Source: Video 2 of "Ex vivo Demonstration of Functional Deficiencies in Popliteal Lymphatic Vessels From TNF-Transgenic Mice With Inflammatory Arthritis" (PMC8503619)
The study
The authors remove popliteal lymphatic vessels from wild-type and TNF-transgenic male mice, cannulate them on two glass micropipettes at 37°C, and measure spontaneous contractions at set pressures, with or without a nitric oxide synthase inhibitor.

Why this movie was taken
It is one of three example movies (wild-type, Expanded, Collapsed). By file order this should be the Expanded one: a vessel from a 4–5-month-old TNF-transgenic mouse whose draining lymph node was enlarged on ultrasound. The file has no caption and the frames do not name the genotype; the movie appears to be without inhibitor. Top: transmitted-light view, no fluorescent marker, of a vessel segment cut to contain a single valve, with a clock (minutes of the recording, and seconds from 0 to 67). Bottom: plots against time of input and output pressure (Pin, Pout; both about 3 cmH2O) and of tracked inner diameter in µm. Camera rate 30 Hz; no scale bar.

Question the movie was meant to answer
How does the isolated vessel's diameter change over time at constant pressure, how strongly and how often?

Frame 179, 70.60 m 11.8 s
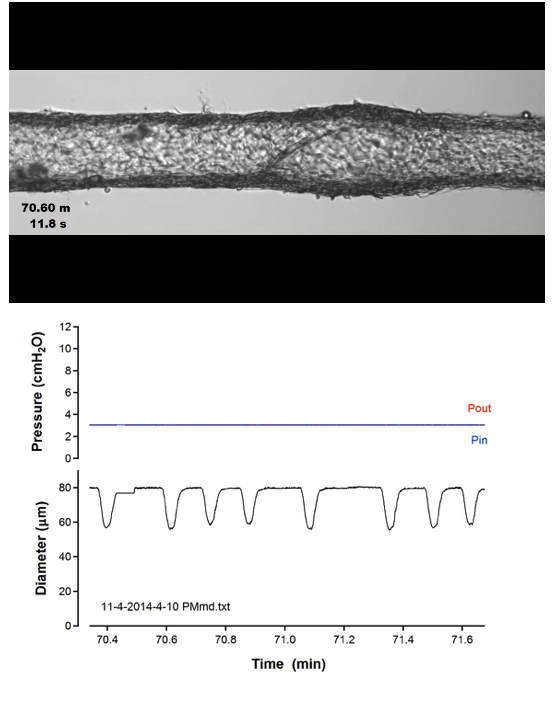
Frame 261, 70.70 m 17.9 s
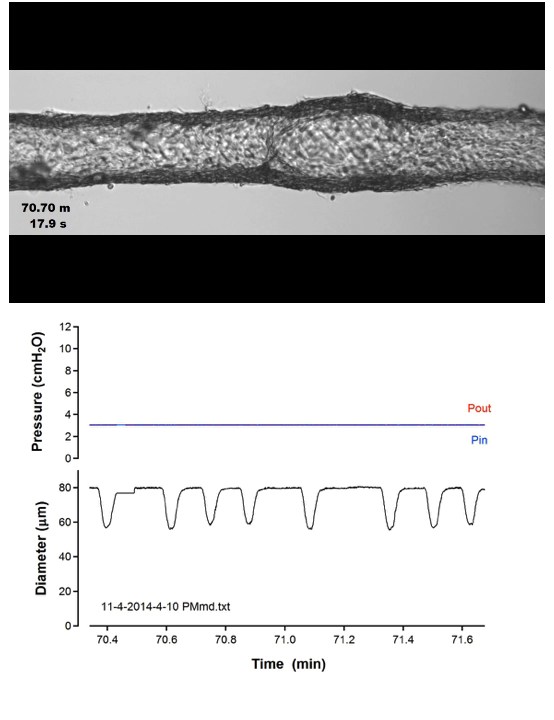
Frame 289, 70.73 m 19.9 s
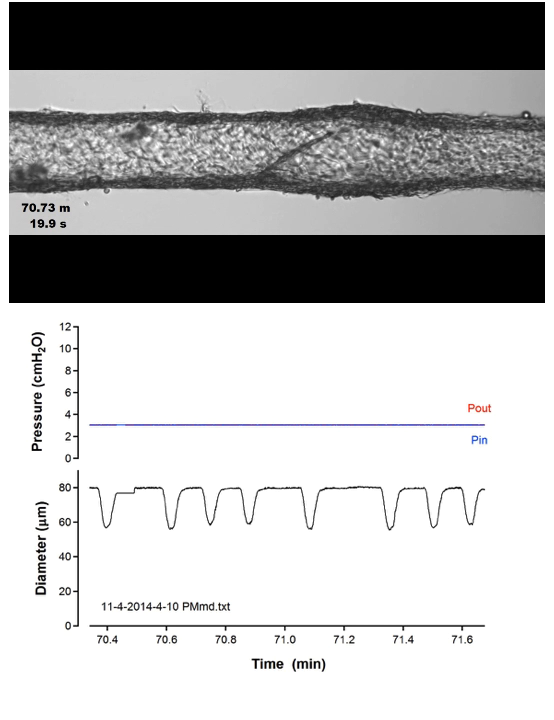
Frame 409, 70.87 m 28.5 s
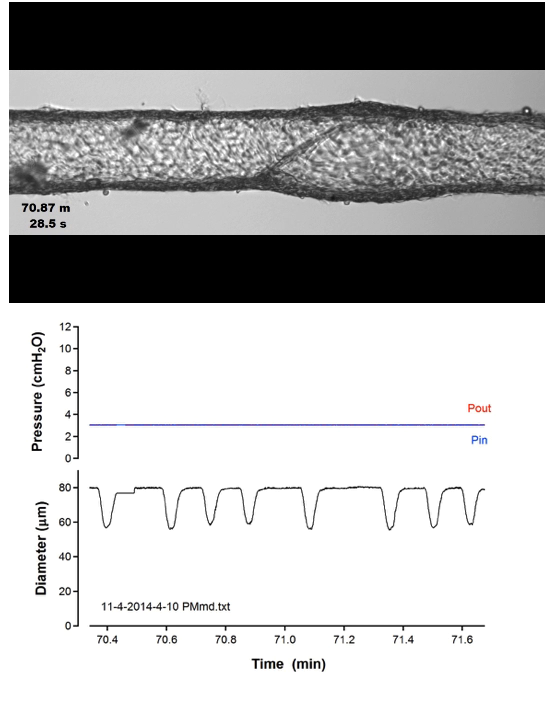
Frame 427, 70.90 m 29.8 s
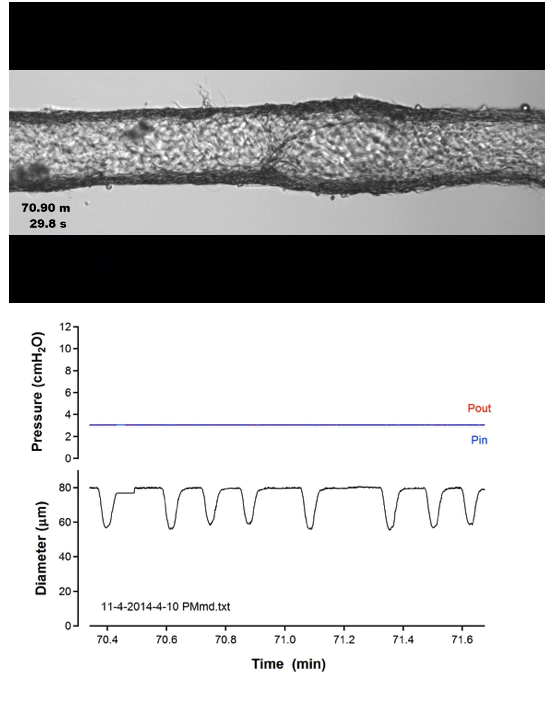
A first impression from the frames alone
The valve seems to reopen while the downstream tube is still contracted, and the sinus then drops below its resting width. Seen: at 11.8, 19.9, 49.3 and 65.0 s the leaflet is straightening or straight and the downstream tube is still narrow. The notes measure the sinus about 6% below rest at this stage, after it held near its resting width at peak contraction. The earlier reading (trapped pressure released) does not explain why a one-way valve opens while downstream pressure is higher. Alternatives: the widening upstream base pulls the leaflets open, since lymphatic valves are known to be biased open when the vessel is distended; fluid leaks back through an incompetent valve; relaxing muscle beyond the field draws sinus pressure below 3 cmH2O; or sinus muscle shortens late. These differ in the sign of the pressure and flow across the valve.

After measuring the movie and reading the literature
Lymph valve reopens as downstream wall relaxes
In all eight beats of one mouse lymph vessel, the valve was halfway open while the tube beyond it was still narrow but already widening again, and the pouch behind the valve shrank to about 5% below its resting width around that moment before refilling.

A collecting lymphatic pumps by squeezing against one-way valves, then refills as its muscle relaxes. The finding claims that this valve reopens while the tube beyond it is still contracted, and that the sinus then drops below its resting width, as if the valve opened against pressure. The test that would settle the cause, pressure on both sides of the valve, cannot be made from this movie; what follows separates what is seen from what is inferred.

I tracked outer walls and leaflet curvature through eight beats of one vessel. In 8/8, the sinus stays near resting width while the valve is closed, although the tube on both sides narrows, and then shrinks to 94.6±1.0% of rest. In 8/8, the leaflet straightens while the downstream tube is still about 10% narrower than at rest.

The wording needs two corrections. First, narrow does not mean still contracting. Using only earlier samples, the downstream tube is already widening at the first sign of straightening in 6/8 beats, and at half opening in 8/8. Second, most of the sinus fall comes before the opening: 4.4 points before half opening and 0.4 after. The minimum is about one sample after full opening. A volume proxy for sinus plus visible downstream tube is falling as opening starts and refilling 0.4 s after full opening, 8/8.

A known event gives this order. In rat vessels with both reservoirs at 3 cmH2O, relaxation drops pressure past the inlet valve below inlet pressure and opens it (PMC5608746). A valve model distends the sinus on closure, and three of four mouse popliteal segments were more distensible past the valve (PMC10044971). So the sinus is plausibly inflated by the closed valve and recoils when that support goes.

Several measurements do not help this reading. In 2/8 beats straightening starts before downstream widening is detectable. The upstream tube widens faster than the downstream one, which alone would lower upstream pressure. Visible volume is still being lost as opening starts, so a small backward leak is possible. The late sinus minimum would also fit late muscle shortening. Throat stretch may help, though the leaflets close at 97% throat width and reopen at 92%.

The other two movies show no resolvable valve, so nothing here concerns arthritis. All five figures were opened: Figure 1B shows the two valve states but one diameter trace, the others pump indices or a scheme. The result is a clear optical case of probable diastolic filling, of modest interest.

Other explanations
(1) Widening throat pulls the leaflets open. For: the throat is at its minimum or widening at the start of opening, and widening 6-9 %/s at full opening. Against: leaflets close at 97% and reopen at 92% throat width, so width alone does not set leaflet shape; it may assist. About 0.13.
(2) Backward leak through a poorly sealed valve empties the sinus. For: sinus+downstream volume falls while the upstream tube fills, in 7/8 beats between the downstream minimum and first straightening (interval zero in the other). Against: upstream can fill from the inlet pipette, and lost volume can leave by the outlet. Untested without tracer. About 0.12.
(3) Sinus muscle shortens late. For: the sinus minimum is 1.2 s after the downstream minimum and the sinus recovers last (half-recovery about 4.1 s, downstream 3.7 s). Against: the minimum falls close to valve opening, as loss of pressure would give. Untested without calcium or tension data. About 0.12.
(4) Artefact (axial shift, tracking, frozen frames). Against: seen over about 80 px of sinus, 8/8 beats, far above noise. Rotation or out-of-plane motion not measured. About 0.03.
(5) Trapped pressure released backwards through the valve: overlaps with (2); not favoured, not excluded.

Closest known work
Nearest: PMC5608746 (passages read), Jamalian 2017, isolated rat mesenteric multi-valve vessels. Same: equal 3 cmH2O reservoirs; relaxation drops pressure past the inlet valve below inlet pressure and opens it. Differs: pressure measured, several lymphangions, rat; no sinus width or leaflet shape in the passages read.
PMC10044971 (passages read), Bertram & Davis 2023: modelled sinus distension on closure; mouse popliteal wall mostly more distensible past the valve (3 of 4 segments). Differs: pressure ramps and model, no spontaneous beat.
PMC6650476 (passages read): model in which the left valve opens and fluid enters during relaxation.
PMC10915029 (passages read): lower muscle coverage of the sinus in a near-mature mouse valve.
PMC12714131 (passages read): restates suction as confirmed.
PMC8357335 (passages read): flow measured in isolated contracting lymphatics; nothing on the sinus in what was read.
PMC12658363 (abstract opening only): venous valve closure and relative vein diameter.
PMC3119101, an id recalled from memory for Davis 2011 on valve gating, is not in the open collection, so that paper was not checked.
Left as new: only the timed sinus trace within the beat, in one vessel.

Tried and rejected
Inner-edge diameters: too noisy around leaflet and debris. Wild-type and Collapsed movies as controls: no resolvable valve. The order 'opens, then the sinus drops': most of the fall precedes opening. 'Downstream widening at first straightening in 8/8': withdrawn, 6/8 with backward-only samples. Throat width alone setting leaflet shape: rejected by different closing and opening widths. Flow from lumen texture was not attempted: the speckle looks like wall, no tracer was identified, sampling is about 5 Hz.

